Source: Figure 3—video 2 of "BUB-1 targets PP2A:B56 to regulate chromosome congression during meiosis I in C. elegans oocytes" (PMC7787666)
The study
The authors film dissected, fertilised C. elegans oocytes going through meiosis I and ask what PP2A does there and which proteins determine where its regulatory B56 subunits, PPTR-1 and PPTR-2, are found.

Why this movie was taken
It compares a wild-type oocyte (top row) with one depleted of the kinase BUB-1 by RNAi (bottom row, bub-1(RNAi)). Left column: PPTR-2::GFP in grey, the endogenous B56 subunit tagged with GFP. Middle: mCherry::histone in grey, marking chromosomes. Right: merge, GFP green and histone magenta. Both rows use the same intensity scaling, and the images are despeckled. Spinning-disk confocal, shown as maximum-intensity projections. The clock is in seconds relative to metaphase I (0 = the frame before chromosome separation was detected), running from -180 to 330 s; about 19 distinct frames, so roughly 30 s apart (estimated). Scale bar 10 µm.

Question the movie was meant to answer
Does the location or amount of PPTR-2 during meiosis I depend on BUB-1, and how do the chromosomes behave in each oocyte?

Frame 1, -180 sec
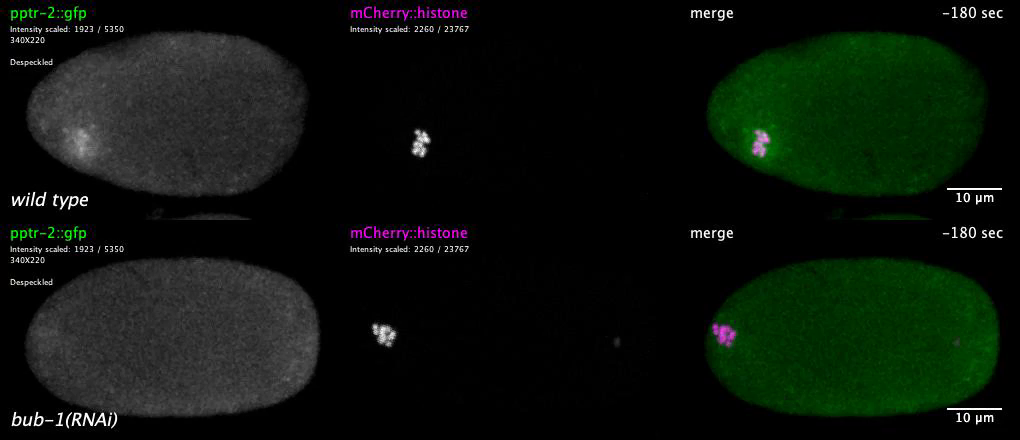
The oocyte is preparing to halve its chromosome number. Its six bivalents, each a pair of joined homologous chromosomes, are captured by a spindle built without centrosomes near the presumptive anterior cortex. Homologs will separate at anaphase I, with one set normally discarded in a polar body. PP2A opposes the kinases that drive this process, and its B56 subunits, including PPTR-2, direct the phosphatase to particular substrates. B56 generally docks on short LxxIxE-type motifs; in vertebrates, the BUB-1 relative BubR1 carries one at kinetochores. BUB-1 is known to sit on worm meiotic chromosomes, so removing it tests whether it recruits PPTR-2, directly or indirectly.

Three minutes before metaphase, both oocytes hold compact clusters of condensed, still-unseparated bivalents, consistent with prometaphase. The wild-type oocyte already concentrates PPTR-2 over its chromosomes and in a hazy zone around them, probably the forming spindle. The BUB-1-depleted oocyte shows only a very faint rise there, although its cytoplasmic PPTR-2 looks similar at matched scaling. That favours lost recruitment over lost protein, though this is one oocyte per condition. Its small histone spot at the opposite end is probably the sperm DNA, kept away from the meiotic spindle.

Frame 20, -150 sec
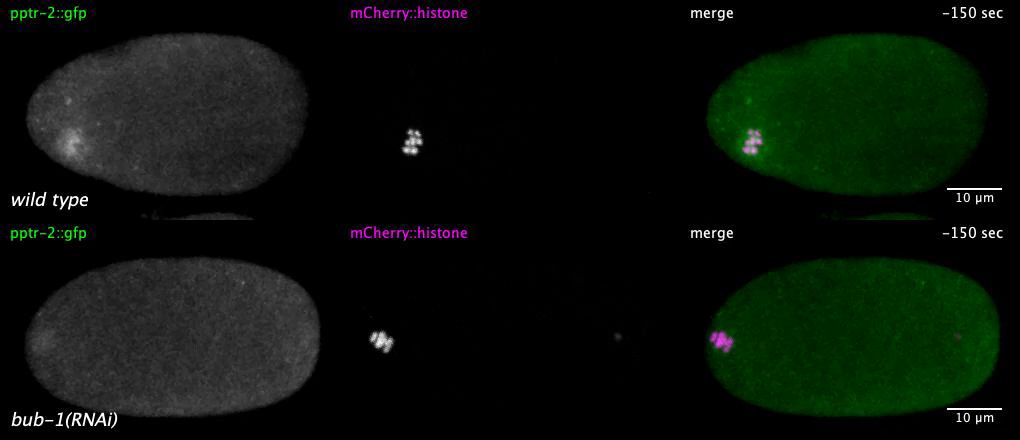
The wild-type oocyte is moving its chromosomes toward the anterior cortex while ordering them. Its cluster has shifted by roughly 1.5 µm within a cell whose outline barely changed, and individual bivalents are easier to resolve. In other studies, worm meiotic spindles reach the cortex with the help of kinesin-1, which packs yolk granules inward along microtubules and seems to push the spindle outward indirectly (PMC12475937). That probably explains this movement, although neither microtubules nor yolk are labelled here. The PPTR-2 concentration travels with the bivalents, supporting association with the chromosomes or spindle rather than with a fixed patch of cytoplasm.

The BUB-1-depleted oocyte also rearranges its bivalents, from a loose cluster into a tighter, oblique array close to the cortex. Some congression is therefore still possible with little local PPTR-2, though neither alignment nor attachment can be judged normal yet. Only a faint haze of PPTR-2 remains around these chromosomes, so this interval gives no sign that recruitment was merely delayed.

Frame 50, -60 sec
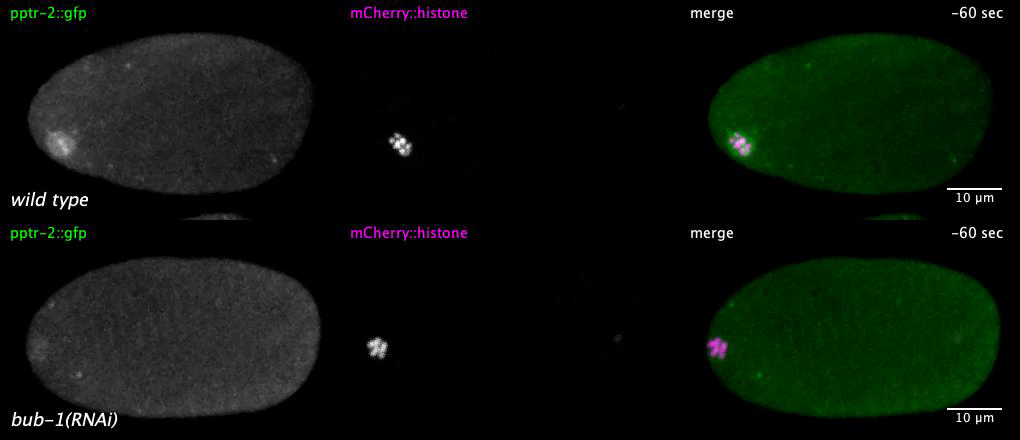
The wild-type oocyte is aligning its bivalents and turning the whole array as it nears metaphase. The bivalents first sharpen into short, stacked rows. Between -120 and -60 s the array then tilts by about 45 degrees. Since -150 s the chromosomes have moved about 2 µm further toward the anterior end, to about 3 µm from the nearest cortex. In other studies, dynein shortens and rotates the meiotic spindle after APC/C activation, shortly before homologs separate. The tilt may be that rotation, but the spindle is unlabelled and a projection hides turns in depth.

PPTR-2 stays with these chromosomes, and its diffuse zone becomes more compact and rounded. This fits PPTR-2 on chromosomes plus the surrounding spindle as it reorganises.

The BUB-1-depleted oocyte keeps its bivalents side by side as a few parallel oblique bars while the cluster tightens and becomes rounder near the cortex. Some ordering therefore survives without BUB-1, even if it looks less regular than the wild-type stack; viewing angle could contribute. Its PPTR-2 remains a faint haze, about 1.3 times the cytoplasm against about 3.5 times in wild type, further weakening simple delay as an explanation. Neither oocyte shows homologs separating yet.

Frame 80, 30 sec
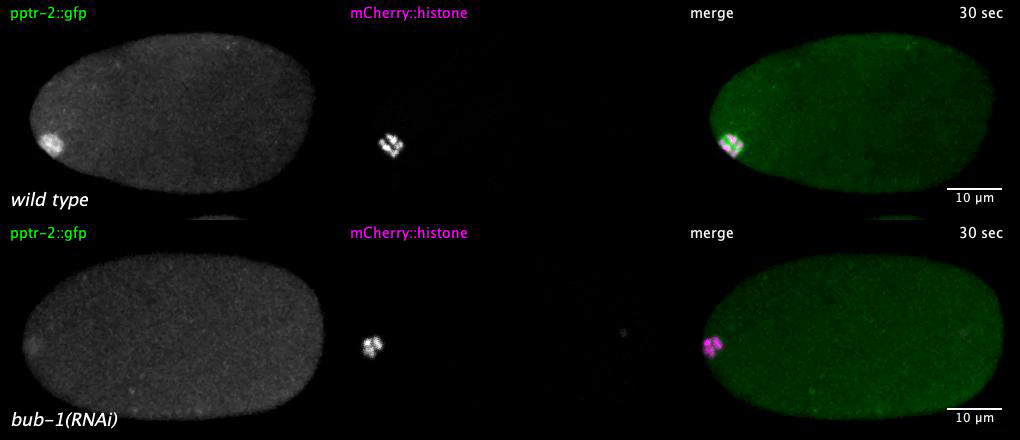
The wild-type oocyte has passed from metaphase into early anaphase I, and its homologs are parting. By 30 s they form two parallel rows with a clear gap, their separation axis roughly perpendicular to the nearby cortex. The rows lie within about 10 degrees of the array's tilt at -60 s, so most of the turn was complete a minute before metaphase. This strengthens the spindle-rotation reading and would point one set toward the future polar body. The trigger is probably separase cutting cohesin between homologs, which this movie does not label.

PPTR-2 becomes brighter and more compact as the homologs part, rising over the chromosomes from about 3.5 to 4.3 times the cytoplasm, and it fills the gap between them as well as surrounding them. It may be joining ring-complex or central-spindle material. In other studies BUB-1 itself peaks between the homologs in early anaphase, in the stretched ring domains (PMC6679583). Spindle shortening could also concentrate PPTR-2.

The BUB-1-depleted oocyte splits its bivalents into uneven clumps rather than two rows. It may be starting a disordered separation, but overlap in projection leaves this uncertain. Its faint PPTR-2 haze shows no matching rise and sinks toward the cytoplasmic level, so anaphase-stage enrichment also appears to need BUB-1.

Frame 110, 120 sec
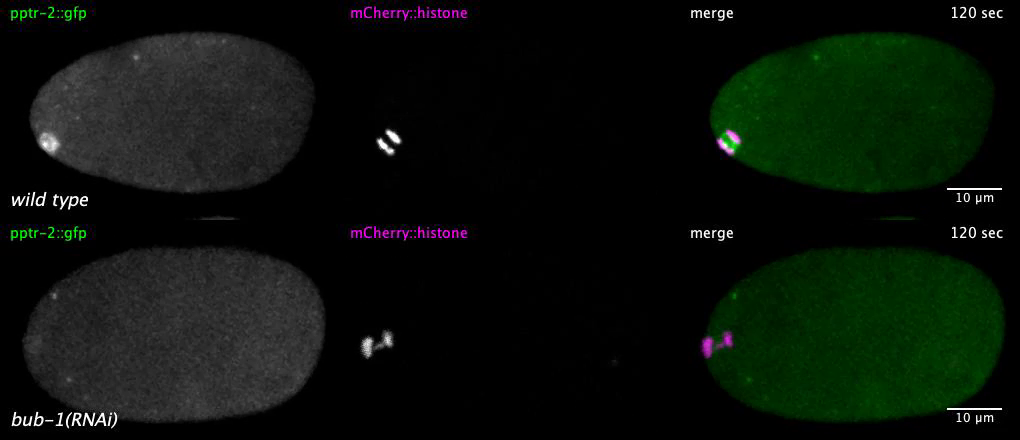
The wild-type oocyte carries its homologs apart as two orderly sets. Individual chromosomes merge into smooth parallel plates whose centres move from about 1.8 to 2.4 µm apart, with no chromatin visible between them. PPTR-2 stays strong from 30 to 60 s, then starts to leave: by 120 s its excess over cytoplasm has fallen by about a quarter, although the cytoplasm does not dim. What remains fills the gap and the plate faces that border it, which fits a central-spindle pool plus inner chromosome surfaces, although neither structure is labelled separately. In other studies BUB-1 also sits between the homologs in early anaphase and leaves the spindle later (PMC6679583), so PPTR-2 may be following it.

The BUB-1-depleted oocyte is now clearly in anaphase, confirming the disordered separation suspected earlier. It pulls or pushes two uneven masses to about 3.7 µm apart at a fairly steady rate, while a strand of chromatin stretches between them from about 90 s. That strand is probably lagging or bridging homologs, from faulty attachment or incomplete resolution; lagging chromosomes are common in other BUB-1-depleted oocytes (PMC6679583). In other studies, central-spindle microtubules drive much of oocyte anaphase, so chromosomes can move apart without being accurately sorted.

PPTR-2 is barely above cytoplasm here, even between the masses. Its loss may contribute to the defect, but BUB-1 has other meiotic roles, so this comparison cannot assign the cause.

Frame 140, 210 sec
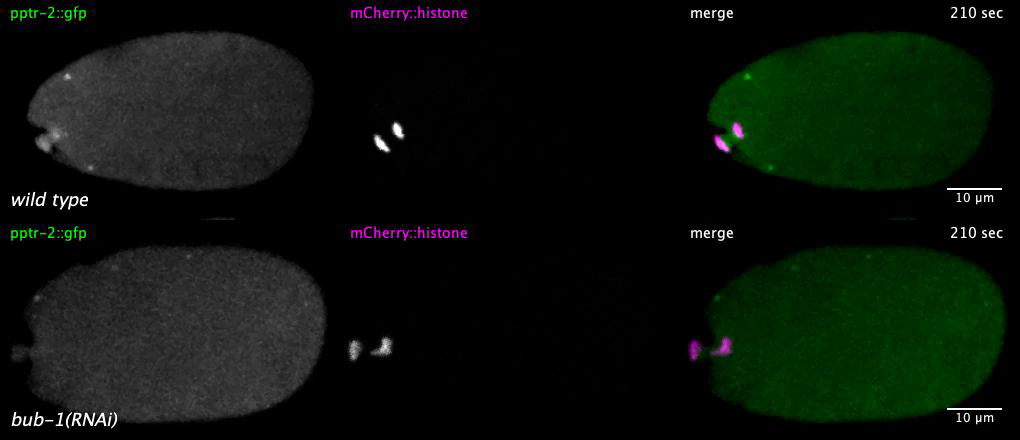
Both oocytes are now pinching an outer chromosome set into what looks like the first polar body. The BUB-1-depleted cortex bulges clearly by 150 s, and the wild-type cortex is indented on both sides of its bulge by 180 s. In wild type the plates move from about 2.4 to 3.9 µm apart, centre to centre, leaving the outer plate in the bulge. In other work, an actomyosin ring over the outer spindle pole ingresses past one chromosome set and then constricts (PMC7571700). The furrow is clear here, but completed abscission is not.

Wild-type PPTR-2 fades around the chromosomes, losing more than half its remaining excess, while its cytoplasmic level barely changes, arguing against bleaching alone. The rest splits into two weaker pools, one on the gap-facing side of each plate, with less between them. PP2A:B56 is probably released as anaphase structures are remodelled, with some divided between bulge and oocyte.

The BUB-1-depleted oocyte moves its masses to about 5.5 µm apart. The chromatin strand loses its outer connection and stays with the inner mass, suggesting lagging chromatin retained in the oocyte. Extrusion can therefore begin despite poor sorting and little PPTR-2 enrichment.

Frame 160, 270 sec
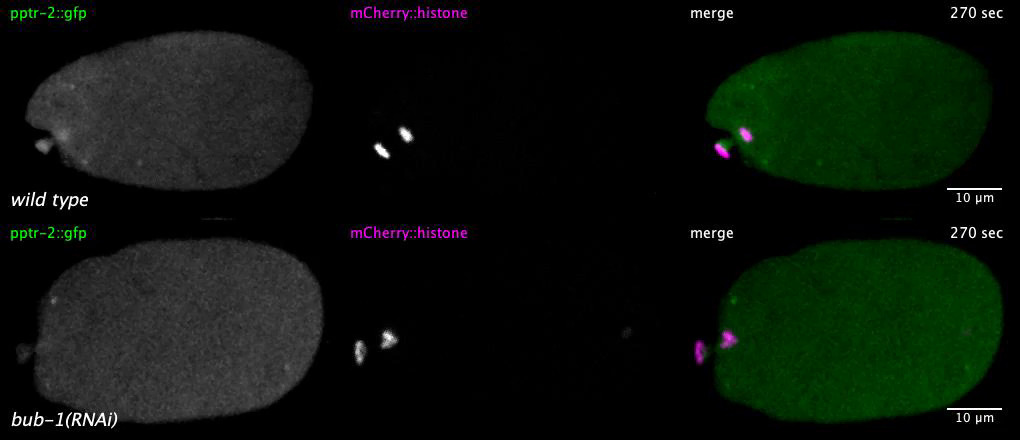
The wild-type oocyte is isolating the discarded homologs in the polar body while its two chromosome sets draw apart. They move from about 3.9 to 5.3 µm, the retained plate moving inward and the outer plate outward by similar amounts, about 0.7 µm each along the axis that joins them. The cleft deepens and the bulge narrows to a thin neck. Central-spindle elongation and ring constriction probably both contribute, though neither is labelled and abscission cannot be confirmed.

Wild-type PPTR-2 still marks both sets, mainly on the sides facing each other. The polar body stays bright, and the retained plate keeps about twice the cytoplasmic level, so release in this oocyte is partial. The neck between them dims to below the cytoplasm. Some PPTR-2 is probably being partitioned into the polar body with spindle remnants.

The BUB-1-depleted oocyte separates its masses only slightly further, to about 5.8 µm. Its trailing chromatin shortens into a compact, angular inner mass, supporting retention of the strand in the oocyte. Its polar body carries only weak PPTR-2, no brighter than cytoplasm, so outward budding continues without the wild-type enrichment. Chromosome counts in each set remain unresolved.

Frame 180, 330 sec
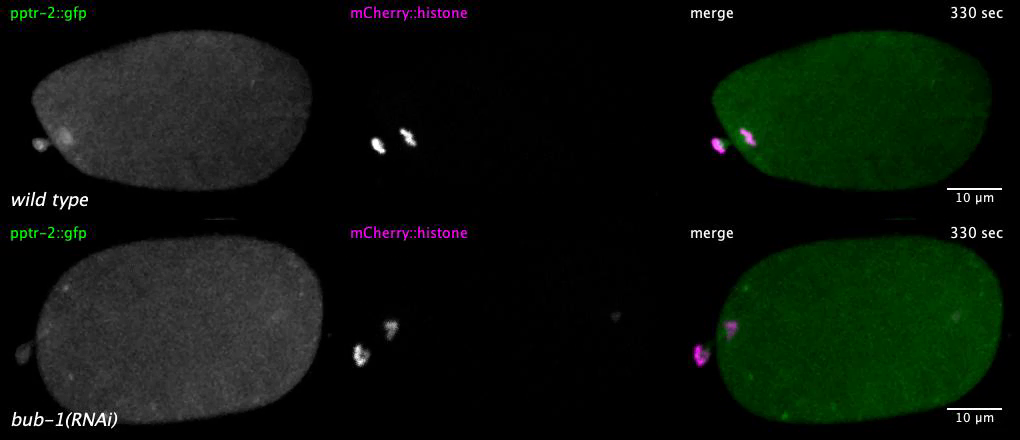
Both oocytes are relaxing the cortex after budding out a polar body. The wild-type cleft opens out by 300 s and the BUB-1-depleted anterior rounds up, leaving each polar body close outside on a thin or barely visible stalk. Contractility probably subsides as the ring narrows, although abscission still cannot be confirmed.

The wild-type oocyte moves its chromosome sets only slightly further apart, to about 5.7 µm, and its retained plate loosens into a stepped outline. PPTR-2 rises modestly around this set between 300 and 330 s, from about 2.0 to 2.4 times the cytoplasm. Its peak also shifts from the plate's outward-facing side to lie over the chromosomes. PP2A:B56 may be reloading onto chromosomes or a forming meiosis II spindle, but this is a single last time point and the signal had never fully left.

The BUB-1-depleted oocyte separates its masses to about 7.6 µm, with its retained chromatin still an irregular clump. PPTR-2 stays near the cytoplasmic level there, with no comparable recovery. A faint PPTR-2 patch does appear over the presumed sperm DNA. Wild-type oocytes in this study's companion movies show patches of similar contrast, so this is probably normal association with paternal chromatin that does not need BUB-1. Strong enrichment around meiotic chromosomes thus depends on BUB-1 in this comparison.

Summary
A C. elegans oocyte uses a centrosome-free spindle to separate paired homologs and discard one set in a polar body, while B56 subunits such as PPTR-2 target PP2A. From -180 to -60 s, the wild-type oocyte brings its bivalents toward the anterior cortex, orders them and turns the array by about 45 degrees, with PPTR-2 concentrated on and around them. PPTR-2 is strongest as the homologs part (0-60 s), when it also fills the gap between the rows, and it is already declining by 120 s, when the homologs form smooth plates. As the outer set enters the polar body, PPTR-2 splits into weaker pools on the facing sides of the two sets. The retained set never loses it fully and shows a modest rise at 330 s.

The BUB-1-depleted oocyte gathers its bivalents near the cortex, partly ordered as parallel bars, with little PPTR-2. It separates them unevenly, with a chromatin strand at 90-120 s that stays with the inner mass by 210 s. It still buds out a polar body, although abscission is unconfirmed in both oocytes.

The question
Strong PPTR-2 enrichment around meiotic chromosomes depends on BUB-1 in this comparison. The frames from -180 to 120 s show it best: wild type holds about 2.8 to 4.3 times the cytoplasmic level over its chromosomes, whereas the depleted oocyte never exceeds about 1.3 times and sinks to cytoplasmic level in anaphase. Cytoplasmic signal at matched scaling is similar, if anything slightly higher after depletion, which favours lost localisation over lost protein, though total amount is not measured. Wild-type homologs separate in order, while depleted homologs separate unevenly with a chromatin strand (90-210 s). The movie answers the localisation question clearly for this pair, but only partly overall: with one oocyte per condition, it cannot show variability, direct binding, or whether lost PPTR-2 causes the segregation defect.

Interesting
1. Wild-type PPTR-2 falls steeply from about 90 s while the cytoplasm does not dim, then rises slightly around the retained chromosomes at 330 s. The fall resembles the known departure of BUB-1 from the anaphase spindle (PMC6679583), so PPTR-2 may leave with it. Confidence in the fall is high; the late rise is one time point, and a companion wild-type movie of PPTR-2 shows no such rise by its end, at 400 s on its own clock. Longer filming with labelled tubulin and BUB-1 would show whether PPTR-2 follows chromosomes, spindle or BUB-1.

2. The BUB-1-depleted oocyte moves its masses further apart than wild type, about 3.7 versus 2.4 µm at 120 s. Faulty attachments or altered central-spindle assembly could loosen control of separation. Confidence is low: projection hides depth, the onset of separation was hard to time, and another BUB-1-depleted oocyte in a companion movie had separated its chromosomes only about 2 µm at 120 s, no further than wild type. Three-dimensional tracking in many oocytes, with labelled microtubules, and with BUB-1 mutants unable to recruit B56, would separate these roles.

3. The depleted oocyte shows a faint PPTR-2 patch over the presumed sperm DNA at 330 s. Companion movies of wild-type oocytes show similar patches, so PPTR-2 probably has a BUB-1-independent site on paternal chromatin, rather than the patch marking incomplete depletion. Confidence is moderate, since the sperm DNA drifts in and out of view. Repeating this with degradable BUB-1 and a sperm chromatin marker would test it.

